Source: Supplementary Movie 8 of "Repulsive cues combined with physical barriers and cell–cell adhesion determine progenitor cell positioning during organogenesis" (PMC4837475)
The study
The authors ask what keeps primordial germ cells (PGCs), the precursors of eggs and sperm, in place in zebrafish embryos once they have reached the region where the gonad will form. They use live imaging, gene disruption and simulations.

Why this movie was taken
To compare individual PGCs in different surroundings. Living, anaesthetised embryos were filmed from 26 h after fertilisation by light-sheet (SiMView) microscopy; no gene disruption is mentioned for this movie. PGCs are red and the developing gut is green, as labelled; the fluorophores behind these colours are not stated for this movie. The outlines look contour-like, probably from edge-detection processing. Single panel, with sections shown one after another: a PGC touching neither gut nor other PGCs (labelled 'no contact'), a PGC with gut contact, and a PGC with contact to another PGC. The asterisk marks the followed cell. Clock in minutes, probably restarting with each section. Scale bar 25 µm.

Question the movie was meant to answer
How does a PGC behave when it is free, when it meets the gut and when it meets another PGC, and how long do any contacts last?

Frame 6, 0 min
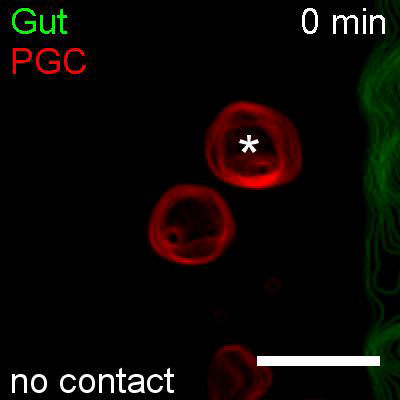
Zebrafish PGCs are specified early by inherited germ plasm and, as other work shows, migrate through the embryo by following the chemokine Cxcl12a through its receptor Cxcr4b. They push forward with blebs, pressure-driven bulges of membrane that form where the contractile actomyosin cortex gives way. By about a day after fertilisation they have gathered in two groups, one on each side of the developing gut, where the gonads will form. Arriving does not necessarily mean stopping. If PGCs stay motile, something must keep them from wandering off or crossing the midline: an attractant, adhesion to one another, or tissues such as the gut acting as barriers. Comparing a free PGC with one meeting the gut or another PGC tests whether such contacts hold the cell or are brief.

The followed PGC begins free. It lies roughly 13 µm from the gut edge, and a narrow dark gap separates it from its nearest PGC neighbour. Both cells are rounded, about 17–19 µm across, with no obvious large bleb. The followed cell is slightly broader on its gut-facing side, but one frame cannot show whether it is polarised or moving. The stacked outlines probably come from processing, so they cannot be read as cortex or membrane folds.

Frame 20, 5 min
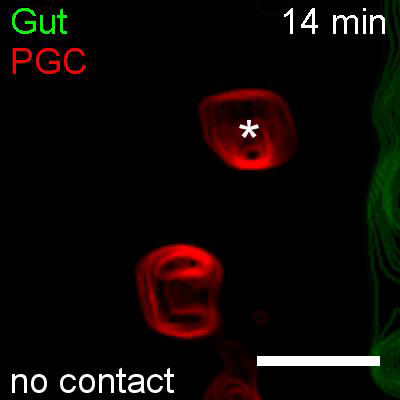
By the clock in the frame, 14 min have passed, and both PGCs remain active in the gonad region rather than settled. They separate from a near-touching start to a gap of about 15 µm, mostly because the unmarked neighbour travels roughly 14 µm along the gut, at about 1 µm/min. The followed cell shifts only 3–4 µm, away from its neighbour, and stays about 15 µm from the gut. Embryo drift cannot explain this, because the two cells move in opposite directions.

The followed cell broadens into a bulge on the side facing away from its neighbour at about 4 min, loses it, and later becomes flat-topped. The neighbour elongates along its path, rounds up, then elongates again. These changes fit cycles of actomyosin contraction and blebbing, though neither cortex nor single blebs are resolved. Proximity alone does not hold these cells together. Active repulsion is possible, but one separation cannot distinguish it from independent wandering.

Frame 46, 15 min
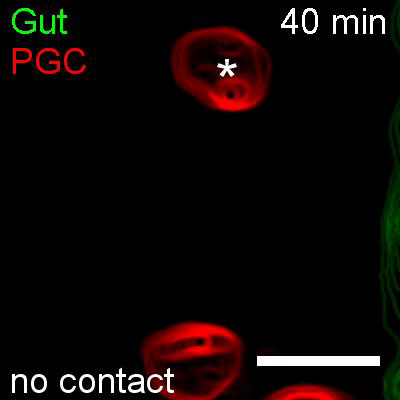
The followed PGC has changed from near-stationary shape cycling to sustained migration. Between 14 and 40 min it travels about 13 µm along the gut axis, away from its neighbour, at a fairly steady 0.5 µm/min without visible contact. It elongates at 22 min, has a broad leading end and narrower rear by about 30 min, then rounds up. That sequence fits repeated protrusion at a front and contraction of the cell body behind, although individual blebs remain unresolved.

The neighbour continues the opposite way, first at about 1 µm/min and then more slowly, with a brief pointed protrusion at 30 min. The gap between them reaches about 43 µm. The followed cell also ends about 25 µm from the gut, partly because the gut edge recedes, so no attraction to the gut is evident.

Other work describes PGCs alternating persistent runs with less polarised pauses, and this resembles a run. Continued separation long after near-contact suggests independent motility more than brief contact repulsion, though a shared guidance cue cannot be excluded.

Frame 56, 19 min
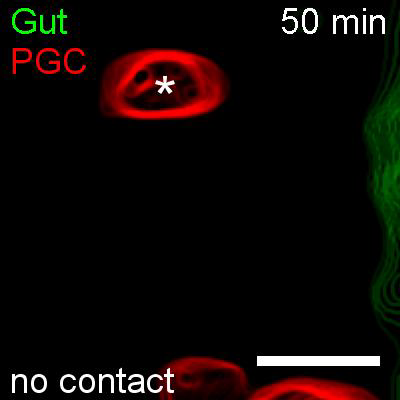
The free PGC turns roughly a right angle and makes a faster run, now directed away from the gut. Its centre moves about 12 µm in 10 min, roughly twice its previous speed. A tapered front extends by 44 min and advances at nearly 2 µm/min, while the rear follows more slowly and the cell stretches from about 20 to 26 µm long. By 50 min the front has slowed and the rear keeps coming. This order fits protrusion first and rear retraction after, probably driven by blebbing and actomyosin contraction, although single blebs are not resolved.

The turn without visible contact shows that a free PGC can reorient on its own or in response to an unseen cue. The cell stays over 25 µm from the gut, even as the gut margin bulges toward it, so nothing yet keeps it close. The neighbour recedes another 7 µm and comes very near a third PGC, but actual contact is unclear at the edge of view.

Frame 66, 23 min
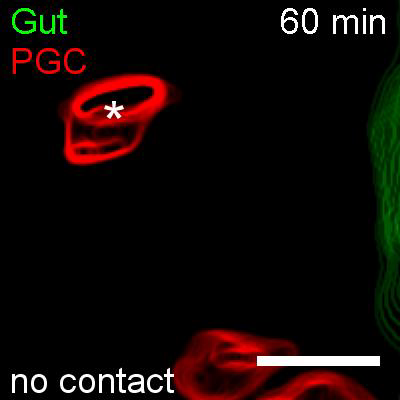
The free PGC turns again by building a new front on its flank, and keeps migrating. From 52 min a rounded bulge grows between its old heading, away from the gut, and the neighbour's direction. The bulge advances about 7 µm by 56 min, stalls, broadens, then resumes, while the opposite side and gut-facing rear draw in. This shifts the cell body roughly 12 µm in 10 min, matching its previous speed. Single PGC blebs usually inflate within a minute or so, so this bulge probably sums several, with cortical contraction pushing cytoplasm into it.

The free PGC is now nearly 40 µm from the gut, still untouched, so its path bends without contact. The neighbour also reverses, moving several micrometres back and extending a thin, roughly 10 µm protrusion toward the gut by 56 min, which then becomes a broader taper. A dark gap now separates it from the third PGC, so any contact did not hold it. The two original cells are approaching again, which further weakens lasting repulsion.

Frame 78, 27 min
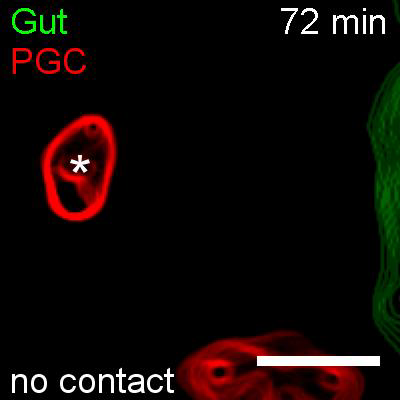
The free PGC first completes its run, obliquely away from the gut and toward the other PGCs, then turns to travel along the gut axis. From 60 to 68 min its front gains about 8 µm at 1 µm/min while the rear draws in almost 12 µm, so the angular cell shortens from about 26 to 23 µm. Front and rear therefore move together, with contraction catching up on earlier protrusion. The old front then stalls. Between 70 and 72 min the side facing along the gut axis surges about 4–5 µm, and the flank facing away from the gut draws in. Probably the cortex yields to internal pressure at a fresh site once the old front loses activity, though neither pressure nor cortex is measured here. Over the whole interval the body shifts roughly 12 µm, again about 1 µm/min.

The cell now lies about 50 µm from the gut, so without contact it can wander well away from it. Meanwhile the neighbour flattens, and its gap from the third PGC closes after about 66 min. That could be renewed contact, or merely overlap in depth, so adhesion cannot be inferred.

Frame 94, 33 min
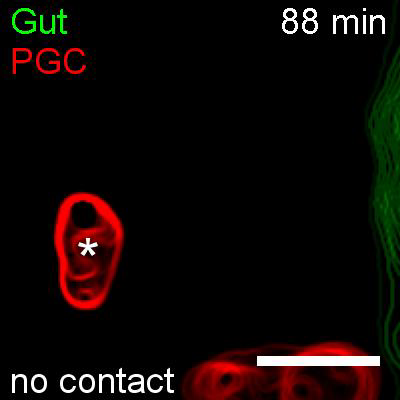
The free PGC is now in a persistent run along the gut axis, back toward its PGC neighbours. Its centre moves about 17 µm in 16 min, matching its earlier speed, while the gut margin barely shifts, so tissue drift is not carrying it. Until 84 min front and rear advance together at about 0.9 µm/min and cell length stays near 21 µm, suggesting that protrusion and rear contraction are balanced.

A bulge on the gut-facing flank is most obvious at 84 min, then partly draws in as a narrower front pushes forward about 7 µm by 88 min. Probably side protrusions lose out to one dominant front, though cortical tension is not measured.

The cell remains about 50 µm from the gut, moving parallel to it, and about 24 µm from the nearest PGC, down from roughly 36 µm. It has thus looped back without touching either, by chance or through an unseen cue. The neighbouring PGCs still overlap in view, and the one nearer the gut rounds up close to its margin; contact is unresolved.

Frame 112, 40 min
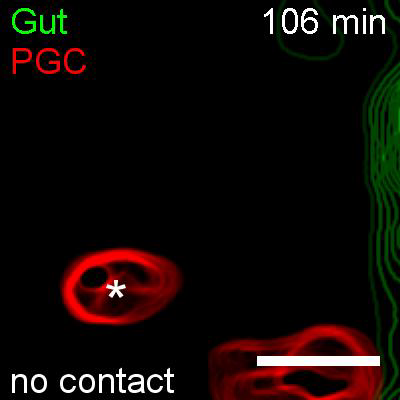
The free PGC finishes one run, then makes roughly a right-angle turn by pushing out a new front toward the gut. From 90 to 96 min it continues along the gut axis at slightly over 1 µm/min, its front becoming broad and blunt. That front stalls by 100 min while the rear still draws in, and a corner on its gut-facing side bulges outward. This bulge grows into the new front, which gains about 11 µm between 96 and 106 min, whereas the opposite side advances only 2–3 µm, so the cell stretches to about 25 µm. Probably blebbing shifts to a new site where cortex–membrane attachment weakens, with rear contraction lagging.

The cell is still untouched, but lies about 39 µm from the gut, down from 50, and about 12 µm from the nearest PGC. This return could reflect an unseen cue or random reorientation. The PGC overlapping its gut-side companion draws in several micrometres and broadens; contact between those two, or with the gut, remains unresolved.

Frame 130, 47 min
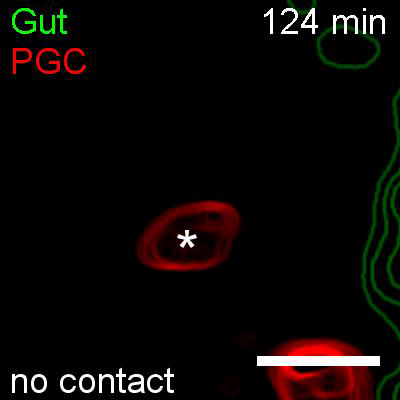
The free PGC carries its new front into another run, angled toward the gut but also away from the nearby PGCs. Its centre moves about 17 µm in 18 min, close to its usual speed. The front stalls briefly, then advances 4–5 µm by 112 min. By 114 min it is broad and blunt, while the rear lags as a taper. The rear then draws in about 6 µm by 118 min and keeps gaining on a slowing front, so the cell shortens from about 25 to 21 µm. This fits delayed actomyosin contraction at the rear, pushing cytoplasm into the front, although neither was measured. The cell's fading outline may mean it is also moving in depth.

Still untouched, the cell is about 27 µm from the gut and 22 µm from the nearest PGC, so neither neighbour halted its approach by contact. The PGC overlapping the gut-side neighbour fades almost completely from view, probably by leaving the imaged depth, so any contact between those two did not hold it. The rounded neighbour remains beside the gut, but contact there is unresolved.

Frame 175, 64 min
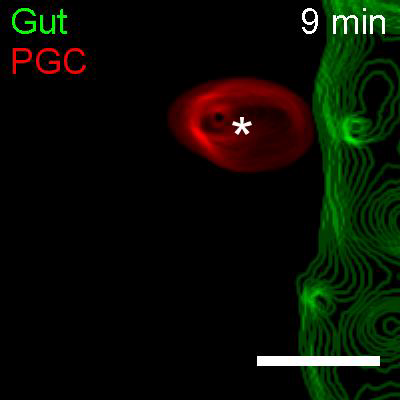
The free PGC ends its section by turning again without touching anything. Its gutward run fades after about 4 µm as it rounds up, and by 138 min it has elongated along the gut axis, pointing toward the other PGCs. Still about 25 µm from the gut, it has roamed for more than two hours without settling. A faint PGC reappears only a few micrometres from it, which supports movement through depth.

The clock restarts with a different PGC, chosen for gut contact. It begins round, about 21 µm across and 12 µm from the gut, then breaks symmetry and sends a broad front to the gut margin by 9 min. That front advances about 10 µm, roughly 1 µm/min, while the rear gains only 2–3 µm, stretching the cell to nearly 30 µm. Gut landmarks slide along the axis, but its edge shifts only 1–2 µm toward the cell, so protrusion closes most of the gap. The cell is now touching or within about a micrometre; adhesion cannot yet be judged.

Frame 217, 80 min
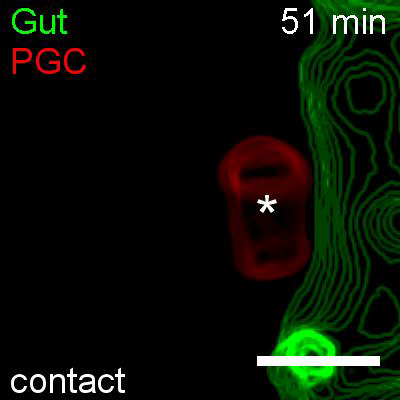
On reaching the gut, the PGC stalls, rounds up and then turns to run alongside it, as if meeting a barrier it cannot cross. Its outline overlaps the gut margin by 12 min, when contact is labelled, and keeps touching it through 45 min. The front gains almost nothing, while the rear draws in about 5 µm between 30 and 36 min, shortening the cell from about 28 to 21 µm. The gut edge bends against the cell at 21–30 min, through pushing or its own deformation.

The cell then tries a free flank beside the margin: a faint bulge at 39 min is mostly lost at 42 min, and another grows from 45 min. By 51 min this new front has advanced about 13 µm along the gut, against about 4 µm at the other end, stretching the cell to about 29 µm. Gut-edge bulges shift the same way, so tissue sliding may help carry it, but not explain the stretching. Probably the blocked front loses out to blebbing at a free flank. The label still reads contact at 48–51 min, but a sliver of gap under a micrometre shows; over half an hour of contact has neither immobilised the PGC nor let it through.

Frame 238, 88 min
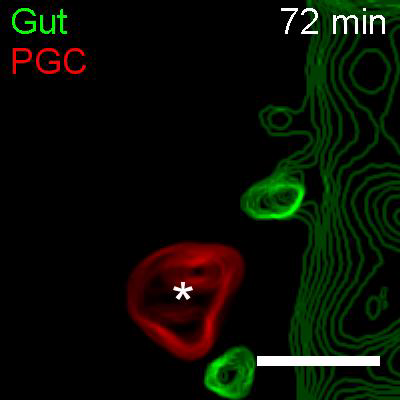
The PGC breaks away from the gut, building a new front on its free side before its gut-side end lets go. By 54 min one end of the stretched cell draws in, and by 57 min the cell has turned across the gut axis: its outer flank has pushed out about 9 µm in 3 min while the other end still overlaps the margin. That end then retracts 4–5 µm per interval, opening gaps of about 2–3 µm at 60 min and 7–8 µm at 63 min. The nearby gut edge barely recedes, so the PGC itself leaves. Any adhesion was evidently weak enough for rear contraction, probably actomyosin-driven, to break.

Gut contact thus lasted roughly 45 min, from about 12 to 57 min with brief near-gaps late on, and deflected rather than captured the cell. It continues at about 1 µm/min, ending some 12 µm from the gut. By 72 min a tapered bulge points along the gut axis, within a couple of micrometres of an isolated gut-marker-positive body of uncertain identity.

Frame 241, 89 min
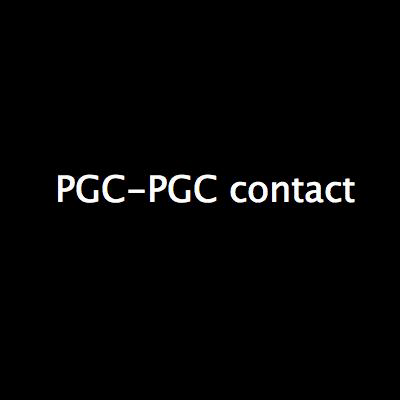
No cells are shown here: a title card ends the gut-contact section and introduces PGC–PGC contact, so the previous PGC's fate after leaving the gut, including whether it touched the gut-marker-positive body, stays unknown.

The next section tests whether PGCs hold one another in place. Zebrafish PGCs are known to carry E-cadherin, so two touching cells could in principle adhere. If adhesion dominates, the pair should stay joined and move together or stop. If contact triggers repulsion, each cell should pull back its touching side and build a front elsewhere soon after meeting. If neither applies, they should touch briefly and part in unrelated directions, as the near-encounters in the first section suggested but could not settle. The roughly 45 min gut contact gives a comparison for duration, though from only one cell.

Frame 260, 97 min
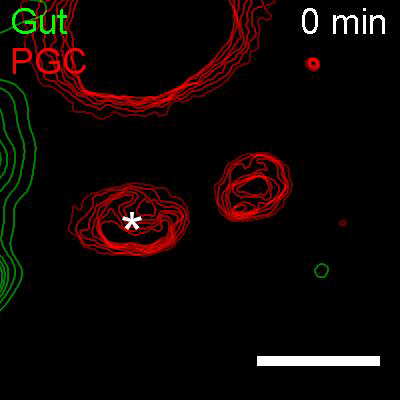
The PGC–PGC section opens with the two cells still apart, so any contact must form from here. The followed PGC is stretched to about 24 µm by 15 µm, with its long axis running from the gut toward the other PGC. Its companion is rounder, about 16 µm by 14 µm, and a gap of roughly 5–6 µm separates them. In the earlier sections such stretching accompanied runs, so the followed cell is probably polarised, but one frame cannot show which end leads. The gut lies about 11 µm beyond its other end, so gut contact is also possible.

A much larger body, over 50 µm across and positive in the PGC channel, lies about 13 µm away. It is too large to be a single PGC, and could be a cell cluster or autofluorescent tissue such as yolk.

At the roughly 1 µm/min seen earlier, either PGC could close the gap within several minutes. Closure alone would not show attraction; how long they stay joined, and which way each leaves, will say more.

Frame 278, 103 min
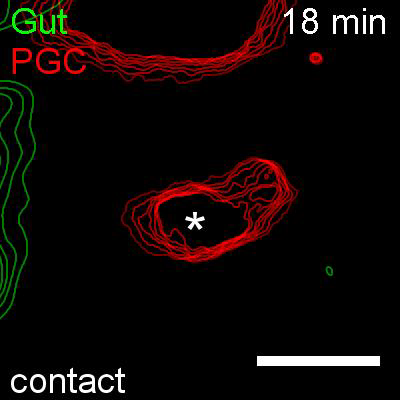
The followed PGC closes the gap and presses against its companion, showing that its companion-facing end was the front. That front advances about 4 µm in the first 3 min, while the rear gains only 1–2 µm; by 6 min the cells are nearly touching. Their outer outlines join by 9 min, and contact is labelled from 12 min. The rear draws in about 4 µm between 6 and 9 min, then another 5 µm by 18 min. Protrusion followed by rear contraction, probably actomyosin-driven, fits the free runs.

The companion's far edge shifts only about 1 µm, so the followed cell does most of the closing. The joined pair shortens to about 36 µm, with an increasingly shared outline. This suggests broadening contact or overlap in depth, not membrane fusion, which these contours cannot show.

Neither cell recoils after roughly 9–12 min together, arguing against rapid repulsion. Adhesion remains possible, but the followed cell's continued push could also keep them together. Its rear is now nearly 20 µm from the gut, so it did not turn toward that tissue.

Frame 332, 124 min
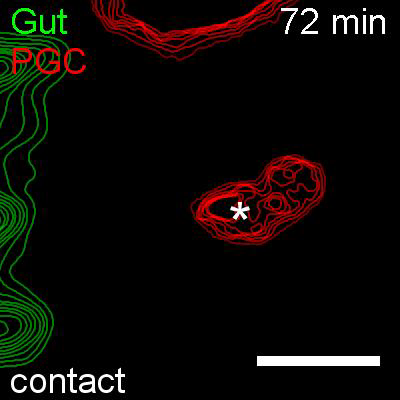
The two PGCs stay together for about an hour, but the area they share changes. After the first meeting the followed cell keeps coming: its rear draws in about 10 µm by 36 min, while the companion's far edge advances only about 2 µm, so the pair compacts from about 37 to 30 µm. The waist between them stays shallow through about 45 min, meaning broad contact or overlap in depth. By 51–60 min both have rounded up around a narrow waist, yet they do not clearly part, and by 72 min the junction has broadened again.

Probably cortical tension rounds the cells while adhesion or renewed protrusion draws them back together; E-cadherin is a candidate, untested here. The pair's centre shifts only about 10 µm in 54 min, roughly 0.2 µm/min against 1 µm/min in free runs. Most of that comes before 36 min, as the followed cell's rear draws in; afterwards the centre moves only about 4 µm, and tissue drift may contribute. Contact has therefore accompanied slow net movement and already outlasts the gut encounter. This rules out prompt repulsion here, but not eventual separation. The pair's gut-side end now lies about 32 µm from the gut.

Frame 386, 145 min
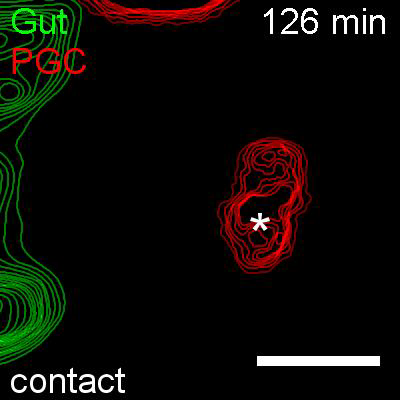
The two PGCs stay in contact for nearly two hours, but they keep rearranging against each other. They first pile together: by 90 min the waist has gone, and the pair has compacted from about 29 to 22–24 µm, little more than the length of one free PGC, so the cells probably overlap in depth. From about 87 min a faint protrusion forms on the gut-facing side, reaches about 5 µm by 99–108 min and is withdrawn between 111 and 120 min. It outlasts a typical single bleb, so it may sum several, yet it becomes no leading front.

As it draws back, between 111 and 126 min, the pair unfolds into two lobes around a waist again, now aligned along the gut axis after turning roughly 60°. Its centre shifts only 1–2 µm in 54 min. Probably protrusions persist while adhesion, perhaps through E-cadherin, resists separation, although poorly directed or opposing movements could also hold the pair in place. The gut is about 25–34 µm away throughout, so it is not confining them.

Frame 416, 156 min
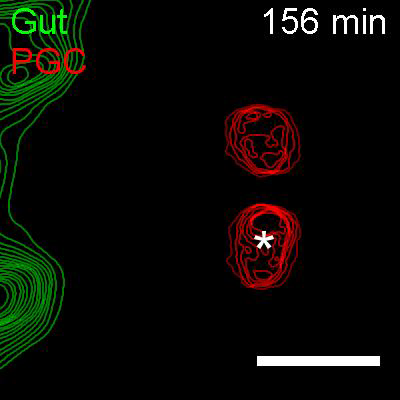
The two PGCs part, so their contact was long but not permanent. They loosen before they leave: a broad junction at 129 min becomes a narrow bridge between two rounded cells by 135 min, then a thin point at 141 min. A gap of just over 1 µm is visible at 144 min, when the contact label is gone, and widens to about 5.5 µm by 156 min. Probably cortical tension rounded the cells and shrank the shared area until any remaining adhesion gave way.

Separation is slow, about 0.3–0.4 µm/min combined, with no sudden recoil. The followed PGC pushes its outer end about 3 µm away from its companion after 144 min, lengthening to about 17 µm. The companion moves the other way, though nearby tissue shifts similarly and may carry it.

Contact lasted roughly 130 min, about three times the gut encounter. Two distinct cells emerge, so they did not fuse. Transient adhesion fits, but one pair cannot show whether it held them.

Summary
Zebrafish PGCs reach the gonad region as motile cells and, here, remain so. They move by pushing out a front and then retracting the rear, probably through blebbing and actomyosin contraction, neither of which is resolved here.

By the clock in each section, the free PGC shifted shape with little travel until about 14 min. It then roamed for more than two hours, at roughly 0.5 µm/min and later about 1 µm/min. It turned repeatedly without visible contact and ranged from about 13 to 50 µm from the gut.

A second PGC reached the gut margin at 9–12 min. It stalled, rounded up, stretched along the margin by 51 min, then built a front on its free side and was clear of the gut by 60 min.

A third PGC migrated to a companion and touched it at about 9–12 min. The pair compacted and rearranged with little net travel, then thinned to a narrow junction. They were apart by 144 min, with a gap of about 5.5 µm at 156 min.

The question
The movie answers this partly. It clearly shows that one PGC of each kind kept moving or changing shape, and that both contacts ended. The free cell wandered and turned untouched (0–138 min, first section). The gut deflected a PGC without letting it through, for roughly 45 min (about 12–57 min, second section). PGC–PGC contact lasted roughly 130 min (apart at 0 min, joined by 12 min, apart at 144–156 min, third section).

Exact durations are uncertain because overlap in depth can resemble contact, and frames here are 3 min apart. With one example each, the movie cannot show typical durations, whether adhesion held the pair, or whether the gut confines the whole PGC population.

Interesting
1. The free PGC made roughly right-angle turns by building fronts on its flank. Its polarity may reset spontaneously, or follow an unseen cue. The turns are clear, the cause unknown. Other work favours spontaneous turning: PGCs polarise and move without Cxcl12a, and the guidance cue is lost from the target after they arrive [PMC8260996]. Imaging membrane and actomyosin reporters at this stage, with any remaining Cxcl12a made uniform or absent, would test this.

2. The gut-touching PGC built a free-side front before its gut end released. Blocked protrusion may redirect blebbing, with rear contraction then breaking weak adhesion. The order is fairly clear, but free cells also turn, so this movie alone cannot show that the gut caused it. Other work reports that PGCs lose their actin brushes at the leading edge on gut contact and form a new front away from it [PMC8260996]. Comparing turn timing across many PGCs, with and without gut, would test it.

3. The PGC pair moved at only about 0.2 µm/min early in contact, mostly through its own compaction, and even less later. It kept reshaping, and parted slowly without recoil. Adhesion may resist continuing motility, or opposed movements may cancel. The slowing is fairly sure within this pair, the mechanism unsure. Reducing E-cadherin in PGCs only and measuring contact time and pair speed would help. Single-PGC motility is a needed control, because E-cadherin also confines blebs to the front of migrating PGCs [PMC7588466].

